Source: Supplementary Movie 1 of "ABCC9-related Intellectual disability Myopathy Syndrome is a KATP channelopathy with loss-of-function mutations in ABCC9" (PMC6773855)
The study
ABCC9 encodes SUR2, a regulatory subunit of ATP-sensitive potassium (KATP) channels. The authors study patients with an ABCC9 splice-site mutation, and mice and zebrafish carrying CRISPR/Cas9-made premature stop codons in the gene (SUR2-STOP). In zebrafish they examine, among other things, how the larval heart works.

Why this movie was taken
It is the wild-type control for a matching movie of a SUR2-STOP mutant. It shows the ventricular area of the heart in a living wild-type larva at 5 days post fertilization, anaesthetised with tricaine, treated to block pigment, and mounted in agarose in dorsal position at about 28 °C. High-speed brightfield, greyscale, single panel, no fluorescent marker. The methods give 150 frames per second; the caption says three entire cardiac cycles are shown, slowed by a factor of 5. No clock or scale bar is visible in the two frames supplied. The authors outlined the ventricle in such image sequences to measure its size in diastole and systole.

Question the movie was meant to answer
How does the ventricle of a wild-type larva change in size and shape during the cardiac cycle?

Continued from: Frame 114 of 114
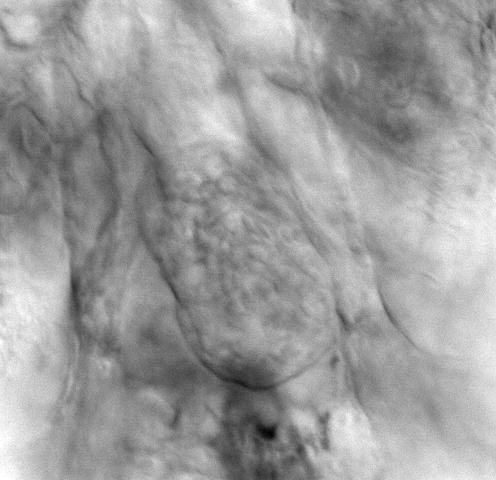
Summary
The larval ventricle contracts when excitation releases calcium and sarcomeres shorten, then relaxes and is refilled from the atrium. Calcium and valve leaflets were not seen, but blood leaving and probably the atrium were. Over about 0.75 s this heart completed three cycles of 38 frames, about 253 ms each if filmed at 150 frames per second (roughly 237 beats per minute; another study reports about 190 at 5–7 days, PMC11413934).

It began near end-diastole. In each beat the outflow tract beyond the base darkened and flickered with what are probably packed blood cells, from about 27, 280 and 533 ms, and had mostly cleared some 90–100 ms later. The leading flank moved inward, and the base and free end drew together, the free end being highest near 150, 405 and 655 ms. The free end then slipped back while that flank dropped further inward, deepest near 193, 447 and 700 ms. Rapid filling followed over about 35 ms, as dark tissue outside the flank, probably the atrium, cleared. The outline then almost paused before the first two refillings led into new contractions.

At 753 ms the outline nearly matched the start, but the mottling inside did not. Much of the diastolic mottling is therefore probably blood cells in transit, held in a muscular wall that repeats its motion closely.

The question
The movie answers this partly: clearly for shape, approximately for size. The wild-type ventricle is a broad, long oval in diastole (frames 1 and 114). By the end of ejection (about frames 20–23, 58–61 and 96–99) it is shorter and rounder toward its free end, and a few frames later (about 30, 68 and 106) it is slimmest and most oblique. The free end rises by about 12% of the visible length, and the tissue capping the base moves toward it by up to 6%, returning earlier. The mid-part narrows by about a tenth during ejection and by about a fifth at the flank's deepest point. The projected outline falls by roughly a quarter if its basal and opposite borders are taken as fixed. Frames 33, 71 and 109 show re-expansion under way. The heart may tilt through focus, so I would not derive volumes or ejection fraction. The mutant comparison needs its own movie.

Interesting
In all three beats the leading flank makes its deepest inward move after the outflow has quietened and the free end has begun to slip back. I am confident of the order, not the cause: flank muscle may hold tension longer, or the relaxing heart may swing. Ventricular calcium or voltage imaging with light-sheet wall tracking would separate them.

Tissue beside the leading flank darkens steadily while the ventricle empties and clears within about 35 ms as it fills. This is what an atrium would do, and it suggests an atrial push into relaxed muscle. The timing is clear; the identity and the drive are probable. Labelled blood cells and both chambers imaged together, or larvae with silenced atria, would test it.

An arched border appears in systole above a rounded apical region (frames 64 and 94) and disappears during filling. Blood mottling fills both sides of it in diastole and the outflow starts farther up, so a contracted ridge or fold is more likely than the ventricle's basal limit, though outlining only the rounded part would change size measurements. My confidence is moderate. A myocardial reporter combined with an endocardial or valve marker, imaged in three dimensions through the cycle, would decide.

